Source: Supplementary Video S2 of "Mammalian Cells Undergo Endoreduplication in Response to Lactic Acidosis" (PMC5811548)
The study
The authors expose cultured human cell lines to acidic medium, with or without lactic acid, to mimic the tumour microenvironment, and test whether this affects chromosome number and cell cycle progression.

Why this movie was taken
It follows live DLD-1 colorectal carcinoma cells during continuous exposure to lactic acidosis; a separate movie shows control medium. The label reads "Media: Lactic Acid pH6.4" (the paper adds 25 mM lactic acid before setting the pH). Cells carry the FUCCI cell cycle reporter: mCherry-hCdt1(30/120) makes G1 nuclei red, mAG-hGeminin(1/110) makes G2/M nuclei green, and S-phase nuclei with both appear yellow. Fluorescence is overlaid on phase contrast. Single panel, 20× lens, no scale bar visible in the frames supplied. The clock (hh:mm) runs from 00:00 to 59:50. Methods state one image every 5 min, but the clock and about 360 distinct frames suggest 10 min steps. White and green arrowheads in the first frame point out particular cells.

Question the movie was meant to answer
How do individual cells move through the cell cycle, and what becomes of them, while kept in acidic medium with lactic acid?

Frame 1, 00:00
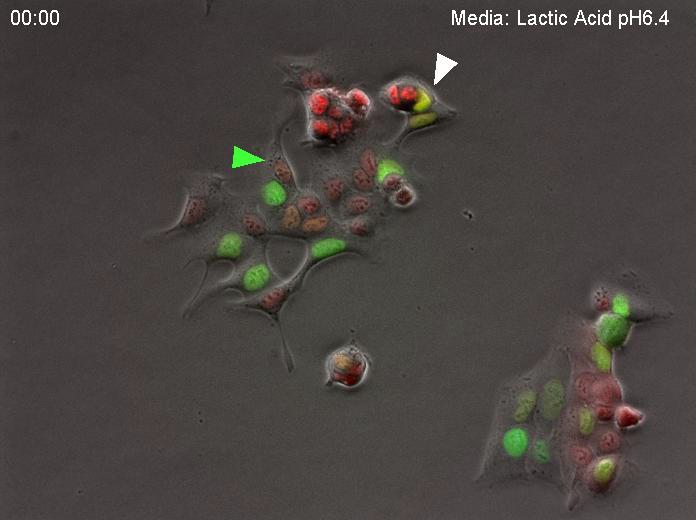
DLD-1 colorectal carcinoma cells grow here as small epithelial islands, and their FUCCI reporters follow two opposing ubiquitin ligase activities. In G1, APC/C-Cdh1 destroys the geminin fragment while the Cdt1 fragment accumulates. Once S phase begins, SCF-Skp2 removes Cdt1 and geminin builds up until mitotic exit. A normal cycle therefore ends with a geminin-positive cell rounding, dividing and leaving two daughters that regain Cdt1. Losing geminin without dividing would instead suggest a return to a G1-like state with replicated DNA, a route to tetraploidy. DLD-1 is known to be near-diploid, so such a change would matter. The experiment asks whether acid and lactate, which burden intracellular pH control, alter this sequence or cell survival.

At the start the population is unsynchronised. Many nuclei carry Cdt1 alone, as in G1; several spread cells carry geminin alone, placing them in late S or G2; others carry both, near the G1/S transition or in S. The cell at the green arrowhead is mostly Cdt1-positive, and the white arrowhead marks a bright double-positive nucleus in a small group. One large cell at the top of the lower island has geminin throughout its body and no visible nuclear outline, so it is probably already in mitosis. Most other cells are attached and spread. The compact clump's strong Cdt1 may reflect long G1 residence, or simply rounded, stacked cells.

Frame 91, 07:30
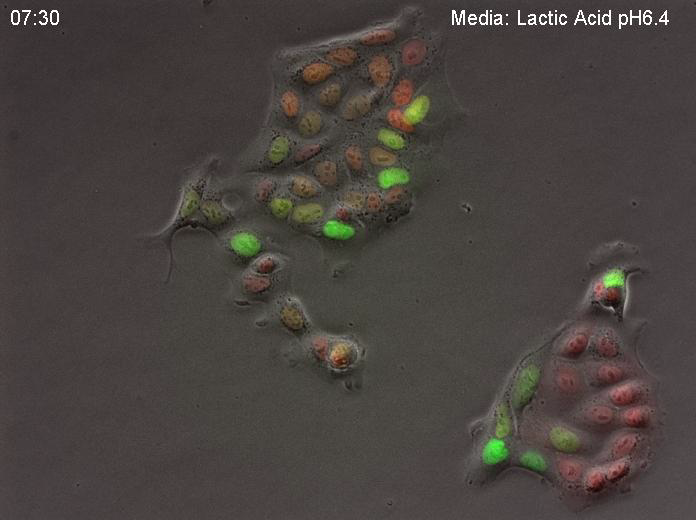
The cells are still cycling and dividing in lactic acidosis, and at least five complete mitosis in the first three hours or so. Three divide in the lower island. The large cell already in mitosis splits by 01:00; two others let geminin spill from the nucleus through the cell at 00:20 and 00:30, as expected once the envelope breaks down, and leave Cdt1-positive daughters by 01:10 and about 01:50. Two geminin-positive cells of the upper group spill at 00:40 and 01:20, contort more than they round, and each leaves two small cells with Cdt1 and no geminin by about 02:30 and 03:20. Loss of geminin at division is ordinary APC/C reactivation, and these mitoses last roughly one to two hours.

The compact clump spreads and merges with its neighbours into one sheet. Its nuclei stay strongly Cdt1-positive after flattening, so stacking alone did not explain that signal; many then become double-positive, consistent with S-phase entry. The green-arrowhead cell joins this sheet's edge and gains geminin too. Most lower-island cells, including the new daughters, remain in G1. Several geminin-positive cells persist undivided for 7.5 hours, which could be normal S/G2 or delay.

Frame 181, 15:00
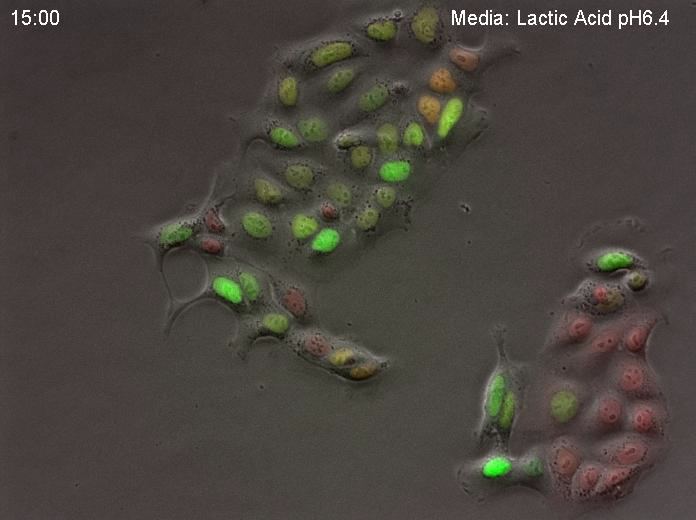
Most cells in the upper sheet advance through S phase together but none visibly divides. Their nuclei, mixed or Cdt1-dominated at 07:30, shift gradually over hours to mostly geminin. This fits ongoing SCF-Skp2 removal of Cdt1 while APC/C-Cdh1 stays off, so lactic acidosis has not blocked S-phase entry. Most lower-island cells nevertheless keep Cdt1 alone, probably in prolonged G1; because both groups share the medium, cell history or local contacts may matter too.

The brightest geminin cells at the sheet's margin and the lower island's corner stay bright, with the reporter confined to the nucleus, so the envelope appears intact. Another 7.5 hours without division makes late S/G2 delay more likely, though still without a control for comparison. Beside the corner cell, one undivided nucleus loses much of its geminin without visibly regaining Cdt1, possibly early APC/C reactivation without mitosis, although focus could contribute. The two Cdt1-positive cells now adjacent at the left junction migrated together and are not new daughters.

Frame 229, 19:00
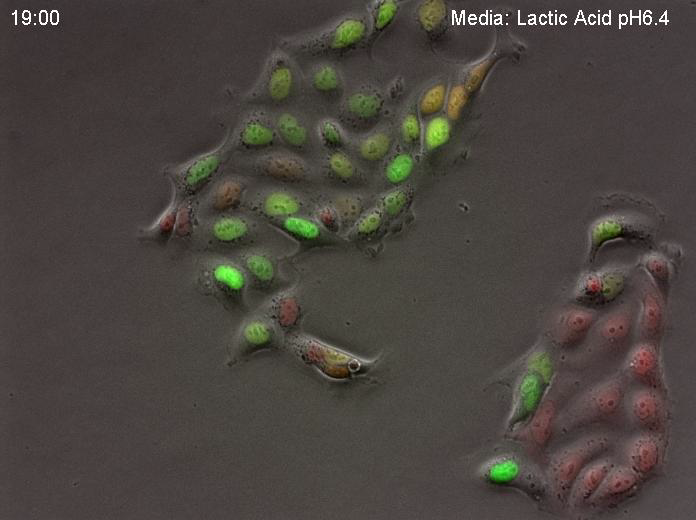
Some cells now appear to exit the geminin-positive state without mitosis. In the lower island, the large undivided nucleus beside the G1 cells, mixed but mostly geminin at 15:00, loses geminin by about 17:00 and shows Cdt1 alone by 19:00. It remains a single nucleus, with no rounding or spill of geminin into the cytoplasm. The small mixed cell near the island's top makes a similar change, and a few central nuclei in the upper sheet also shift toward Cdt1. The gradual, hours-long switch suggests APC/C-Cdh1 reactivating while Skp2 activity falls. If S phase was complete, these cells enter a G1-like state with 4N DNA; retreat from early S remains possible, since DNA content is not measured.

Most sheet cells instead keep or gain geminin, and the brightest remain undivided. The dim nucleus beside the corner cell fades almost completely, strengthening the case for real geminin loss, although Cdt1 has not clearly returned.

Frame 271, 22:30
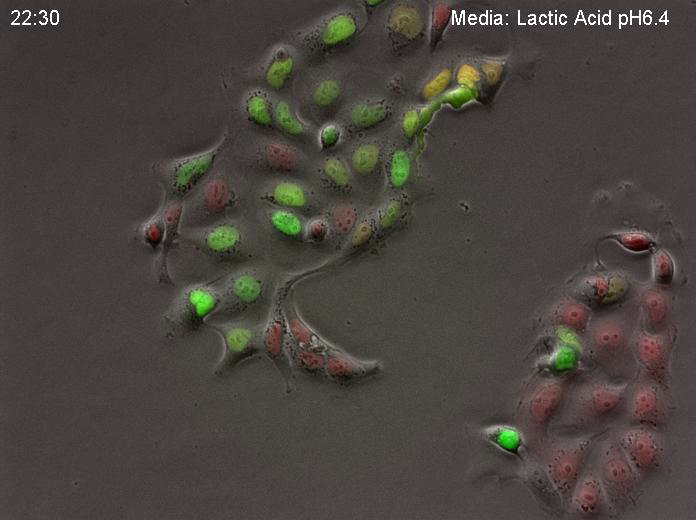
More cells now leave the geminin-positive state without dividing. The clearest is the cell at the lower island's top, which goes from mostly geminin at 19:00 to mixed by about 20:40 and Cdt1 alone by 22:00. It stays a single nucleus, with no rounding and no geminin spill. Loss of geminin and return of Cdt1 over roughly three hours fits APC/C-Cdh1 reactivating as Skp2 activity falls. Because this cell was geminin-dominant beforehand, a G1-like state with replicated DNA is likely, though unmeasured. Several nuclei in the upper sheet and the mixed cells in its trailing group complete the same switch, with no added nuclei.

One bright margin cell, the cell marked by the white arrowhead at the start, takes another course after more than 20 hours with geminin: between 22:00 and 22:30 geminin spreads from its nucleus through an elongated body and thin processes. This is probably envelope breakdown at mitotic entry, but without rounding yet, envelope rupture remains possible. Other bright cells still keep geminin nuclear, so delay and mitotic bypass coexist.

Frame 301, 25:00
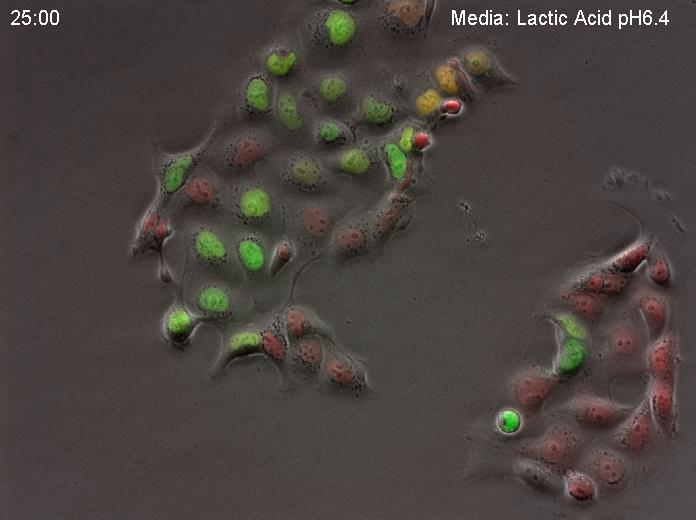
The elongated margin cell appears to complete division, supporting mitotic entry over envelope rupture. With geminin still throughout its body, it pulls in its processes and changes shape repeatedly, and is compact by 24:10. By 24:40 two small, rounded Cdt1-positive cells without geminin lie in its place. Geminin disappears within about 30 minutes, as expected when APC/C acts at mitotic exit. The roughly two-hour, poorly rounded mitosis may have been difficult, and the daughters remain compact, so their survival is uncertain.

Elsewhere, cells keep leaving the geminin-positive state without division, and far more slowly. Two neighbouring mixed nuclei at the sheet's inner margin, a large nucleus at its top and the last mixed nucleus at the lower island's top all become Cdt1-dominated, each remaining single.

The lower island's corner cell rounds up but keeps bright geminin; this could be mitotic entry or weakening adhesion, since no division follows yet. Its counterpart at the upper sheet's corner also rounds and dims, without clear Cdt1 return.

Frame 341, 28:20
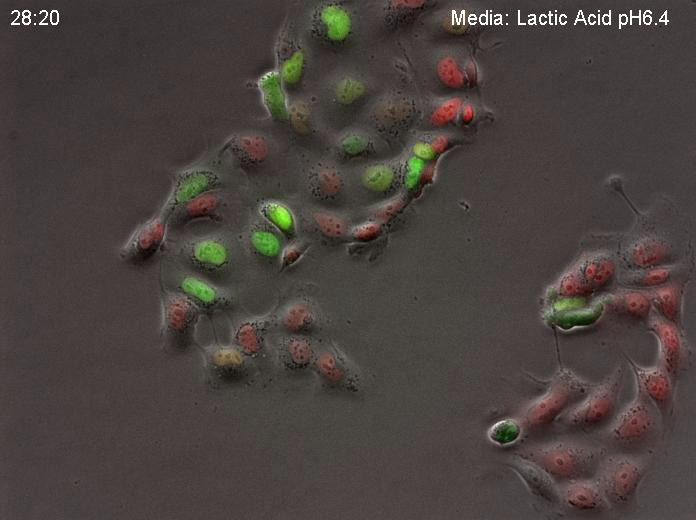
Mitotic bypass now reaches even a cell that had rounded up. The upper sheet's corner cell trades geminin for Cdt1 between about 25:40 and 27:40, then re-spreads with one nucleus, so its earlier rounding did not lead to division. The two bright mixed cells at the right margin and a central mixed nucleus also become Cdt1-dominated while remaining single. This again fits gradual APC/C-Cdh1 reactivation, with DNA content unknown.

Other cells probably enter mitosis but struggle to finish it. In the lower island, the larger of two touching geminin-positive cells has the reporter throughout its body from about 25:40, then contorts and elongates without dividing by 28:20; its partner keeps a bounded nucleus. An upper-margin cell, the one marked by the green arrowhead at the start, shows the same spill by 28:20. Envelope breakdown with poor rounding and a delayed exit is likely, though rupture in a failing cell is possible. The lower corner cell's geminin dims as it stays compact, without Cdt1 return; its fate is unclear. The small daughters from the earlier division remain attached and Cdt1-positive.

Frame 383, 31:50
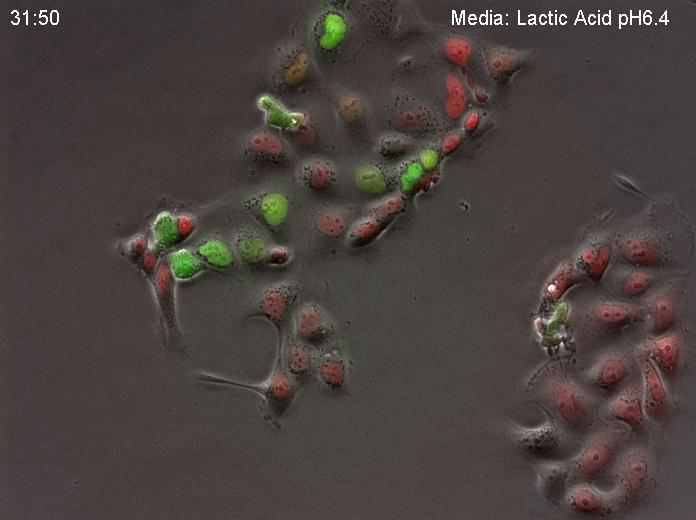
Mitotic entry continues, but completion is slow and abnormal. At the upper sheet's left corner, geminin spreads from one nucleus through its cell by 29:00. The cell rounds, contorts and is still undivided at 31:50. A neighbour does the same faster: geminin is nuclear at 30:40, diffuse at 31:20, and the cell is compact by 31:50. Spill followed by rounding fits envelope breakdown at mitotic entry.

In the lower island, two touching cells change places in this sequence. The contorting cell's outer lobes lose geminin between about 30:50 and 31:30 and become granular, blebbing and weakly Cdt1-positive, so it has probably left mitosis after more than five hours. The partner's nucleus loses its outline and spreads its geminin from about 30:30, so it has probably just entered mitosis and supplies the geminin that remains. The two overlap, so this assignment is likely but not certain. The upper-margin cell keeps geminin and becomes irregular, without dividing.

Elsewhere bypass continues: the trailing group's mixed nucleus becomes Cdt1-dominated while single, and two upper-sheet nuclei shift that way. The lower corner cell loses geminin and re-spreads without Cdt1, arguing against imminent death.

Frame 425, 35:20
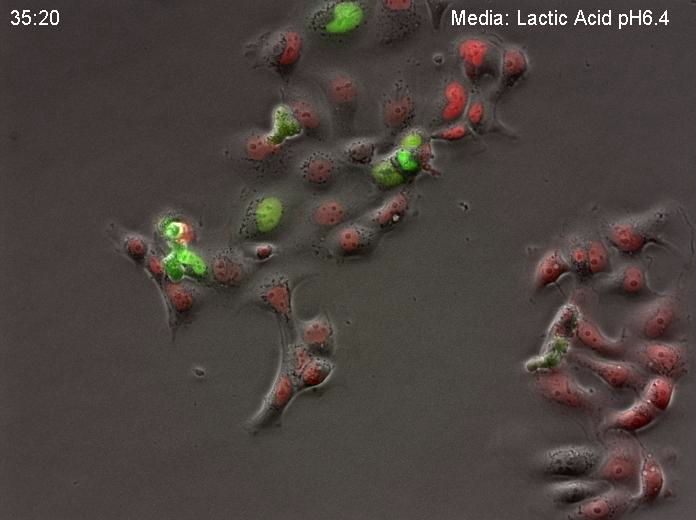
Mitosis and mitotic bypass now diverge sharply. Most cells that spilled geminin stay stuck. At the upper sheet's left corner, the two that entered mitosis contort and press together for over three hours without leaving clear Cdt1-positive daughters, and by 35:20 one is a bright, irregular body. The upper-margin cell keeps geminin through about seven hours of shape changes, dimming late. Persistent geminin suggests APC/C never became fully active, probably because the spindle checkpoint stays on, though failing cells could also retain it. In the lower island, the cell that entered mitosis around 30:30 still holds geminin and elongates. Granular, weakly Cdt1-positive bodies cling to it, probably the products of its neighbour's late mitotic exit.

Bypass is orderly by comparison. Beside the left-corner cells, a dim geminin nucleus becomes mixed by 33:00 and Cdt1-positive by 33:40, still single and spread. The remaining mixed nuclei in the upper sheet also become Cdt1-dominated without dividing. The large central nucleus and the top-margin nucleus still hold geminin, so their fate remains open.

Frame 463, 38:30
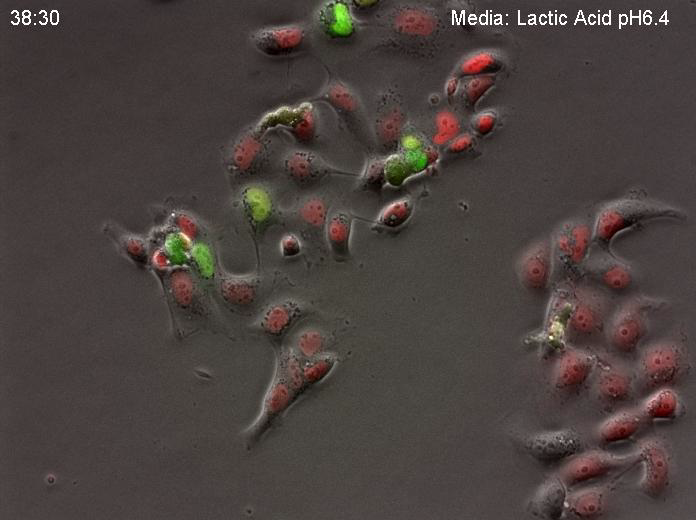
Cells in prolonged mitosis now start to lose geminin, though none divides cleanly. At the left corner, the first cell to have spilled loses most of its geminin between 35:50 and 37:00, some seven hours after envelope breakdown, as expected if APC/C is activated late. It first becomes a granular body beside a Cdt1-positive neighbour; by 38:30 a compact Cdt1-positive body lies nearby and may be one daughter, although Cdt1-positive cells were already there. The upper-margin cell stretches into a thin, blebbing body whose geminin dims, so it may be close to mitotic exit or failing. In the lower island, the ragged geminin-positive cell folds over a Cdt1-positive neighbour in bright specks without breaking up or leaving daughters.

In the inner-margin cluster, one large mixed cell spreads its signal from nucleus to whole body at about 37:00 and compacts, which is probably a new mitotic entry. The large central nucleus remains mixed and single.

Most cells that bypassed mitosis stay attached, spread and Cdt1-positive. None clearly regains geminin, suggesting a prolonged G1-like state, although a small Cdt1-positive cell rounds up, probably losing adhesion.

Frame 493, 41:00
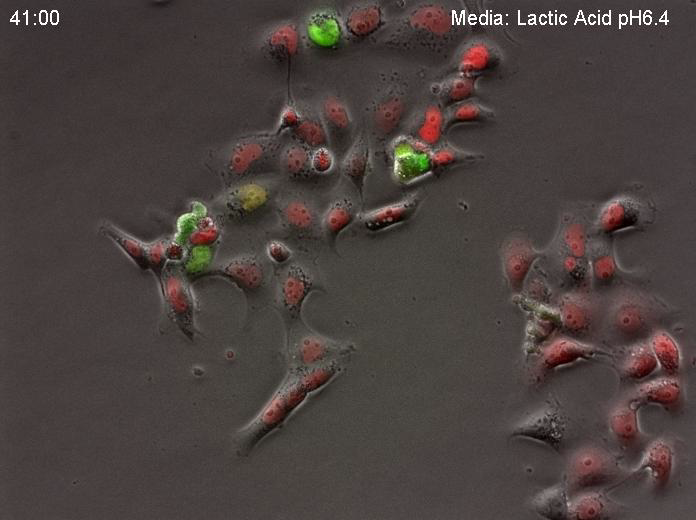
Two long-stalled cells now appear to leave mitosis as pairs. The upper-margin cell's contorted body loses its remaining geminin by about 39:40 and becomes granular and Cdt1-positive. By 41:00 two small Cdt1-positive bodies lie either side of the original neighbour: one compact with thin processes, one round and bright-edged. At the left corner, where one cell lost geminin by 37:00, two small granular Cdt1-positive bodies are distinct from the older neighbours by about 39:30. This suggests late APC/C activation, after some 11 hours in the first cell and seven to eight in the second, with division into two. Fragmentation could look similar, and the bodies' viability is doubtful.

The large central nucleus takes the bypass route. Its geminin fades steadily relative to Cdt1, while the cell stays spread with one nucleus.

Other cells remain stuck. In the inner-margin cluster, the dim geminin cell contorts and brightens at its edge without dividing, and the second left-corner cell elongates and blebs while keeping geminin. The top-margin cell rounds but stays geminin-positive, possibly entering mitosis. The lower island's ragged cell keeps changing shape and holds geminin.

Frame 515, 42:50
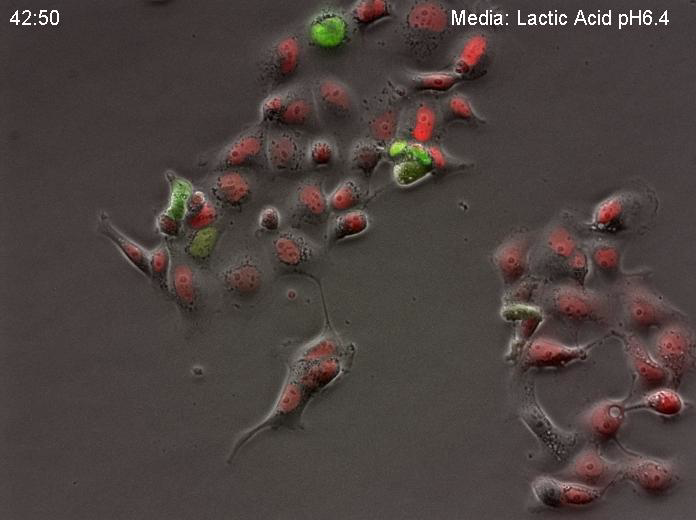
The large central cell now completes mitotic bypass. Its nucleus goes from a geminin-Cdt1 mix at 41:00 to Cdt1-dominated by 42:50, staying single and spread, as expected if APC/C-Cdh1 degrades geminin while Cdt1 accumulates. The smoother geminin-positive cell at the left corner seems to start the same switch: its nuclear signal dims and becomes mixed without rounding or division. DNA content remains unmeasured.

Cells still held in mitosis follow no such orderly course. The second left-corner cell and the inner-margin cluster keep geminin while changing shape, and one cluster body dims without producing clear daughters. The lower island's ragged cell still moves and keeps some geminin.

The small Cdt1-positive bodies from both late mitotic exits persist. Of the upper-margin pair, one settles against its neighbour, and the rounded one loses its bright edge by 42:50, suggesting partial re-adhesion. That favours surviving daughters over fragments, though weakly. The top-margin cell remains rounded and geminin-positive with no division, so its mitotic entry is unconfirmed.

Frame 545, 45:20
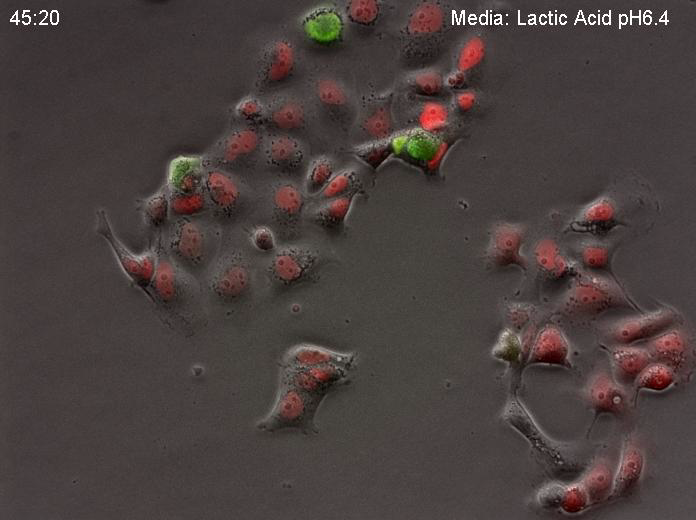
Mitotic bypass finishes in another cell: the smooth left-corner cell goes from mixed at 42:50 to mostly Cdt1 by about 44:30, and its single nucleus stays spread at 45:20. Its gradual switch, without rounding or division, again fits APC/C-Cdh1 reactivation and Cdt1 recovery.

The cells still held in mitosis reach no comparable resolution. The left-corner contorted cell pulls into a compact body that still holds geminin, and the lower island's ragged cell bends, coils and compacts, with only weak geminin. Such movement means its cortex still contracts, so it is stalled but not clearly dead. The inner-margin cluster tightens around a rounded geminin-positive cell, with no clear new daughters. By contrast, one small Cdt1-positive body left by the earlier left-corner exit flattens and puts out a process by 45:20, so it is probably a living daughter.

The top-margin cell keeps bright geminin ringed by granular cytoplasm, which suggests an intact nucleus and G2 delay more than mitosis. Most Cdt1-positive cells keep migrating and reshaping without regaining geminin, so their G1-like arrest, not loss of motility, probably limits growth.

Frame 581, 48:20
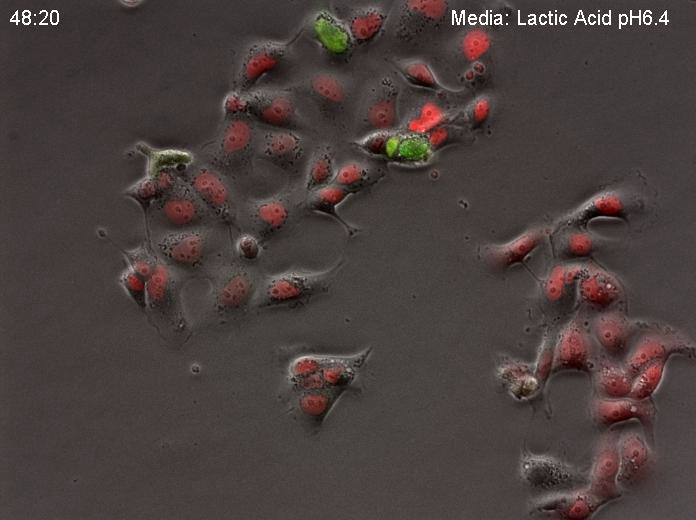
No cell clearly changes cell-cycle state over these three hours. The top-margin cell elongates and then becomes oval, keeping bright, smoothly bounded geminin without spill or division. Its earlier rounding therefore did not lead to mitosis, and a G2 delay with APC/C-Cdh1 still off fits better. The inner-margin cluster also holds its geminin and yields no daughters.

The cells stalled in mitosis continue to contract. The lower island's ragged cell compacts, stretches into a dumbbell by 47:20, then collapses into a granular, blebbing body by 48:20. Its two lobes rejoin and never become Cdt1-positive daughters, so this was probably unstable cortical contraction, not cytokinesis. The left-corner cell throws out blebs and curls while retaining weak geminin, some 17 hours after its envelope broke down.

The lower corner cell, now lacking both reporters, thins its long process to a tether, loses it by 47:50 and retracts toward its neighbours. Reporter loss has not stopped its motility. Surrounding Cdt1-positive cells migrate and reshape, and none regains geminin, so the G1-like arrest holds.

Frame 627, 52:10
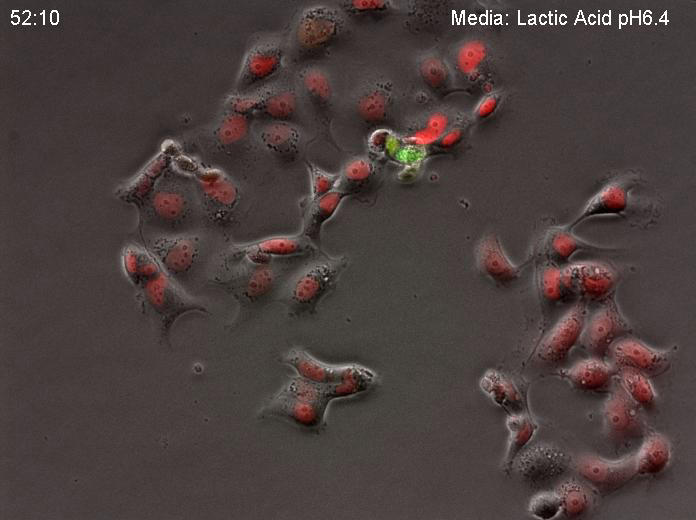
The top-margin cell now ends its long G2-like delay by mitotic bypass. Its geminin fades steadily from about 49:00 as Cdt1 appears, leaving a weak, Cdt1-leaning mixed nucleus by 52:10. The nucleus stays single, with no geminin spill, so gradual APC/C-Cdh1 reactivation again fits, probably leaving a G1-like cell with replicated DNA.

Two cells held in mitosis for about 20 hours also lose geminin now, which points to late APC/C activation and mitotic exit. The left-corner cell stretches into a bent rod, its geminin is almost gone by about 52:00, and by 52:10 it has pinched into a chain of bright-edged lobes. This could be late, irregular cytokinesis or fragmentation. In the lower island, the ragged cell lengthens, recoils and blebs as its geminin fades by about 51:00, leaving a granular body with weak Cdt1. Other Cdt1-positive bodies overlap it, so whether it divides cannot be told.

Only the inner-margin cluster clearly keeps geminin, now in a tighter, patchier mass with blebs beside it. Surrounding Cdt1-positive cells keep migrating without re-entering S phase.

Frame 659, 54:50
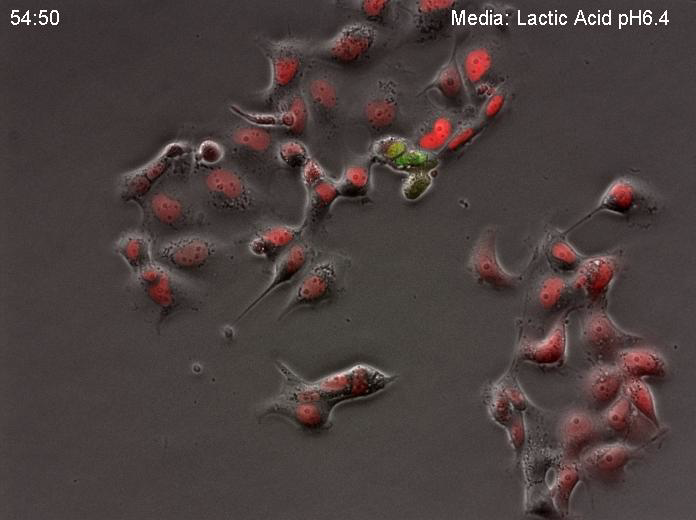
The top-margin cell finishes its mitotic bypass. Its weak geminin-Cdt1 mix becomes clearly Cdt1-dominated by about 53:30, and the single nucleus stays spread at 54:50, consistent with APC/C-Cdh1 holding geminin low while Cdt1 recovers.

At the left corner, the pinched cell resolves into two bodies. By about 53:40 one lies stretched against an older pair of Cdt1-positive cells, and the other is round, bright-edged and weakly Cdt1-positive, with no geminin in either. After some 20 hours in mitosis this looks like a very late division, though fragmentation into two pieces cannot be excluded.

That leaves geminin only in the inner-margin cluster, where it dims and looks less orderly. One body pushes out a growing lobe with weak, mixed signal throughout, while its neighbour's patchy geminin fades. No clear Cdt1-positive daughters appear, so the cell that spilled its reporters there many hours ago is probably still stalled or failing.

A spread Cdt1-positive sheet cell contracts into a small granular body between 54:20 and 54:50. Others keep migrating, one trailing a long retraction fibre, and none regains geminin.

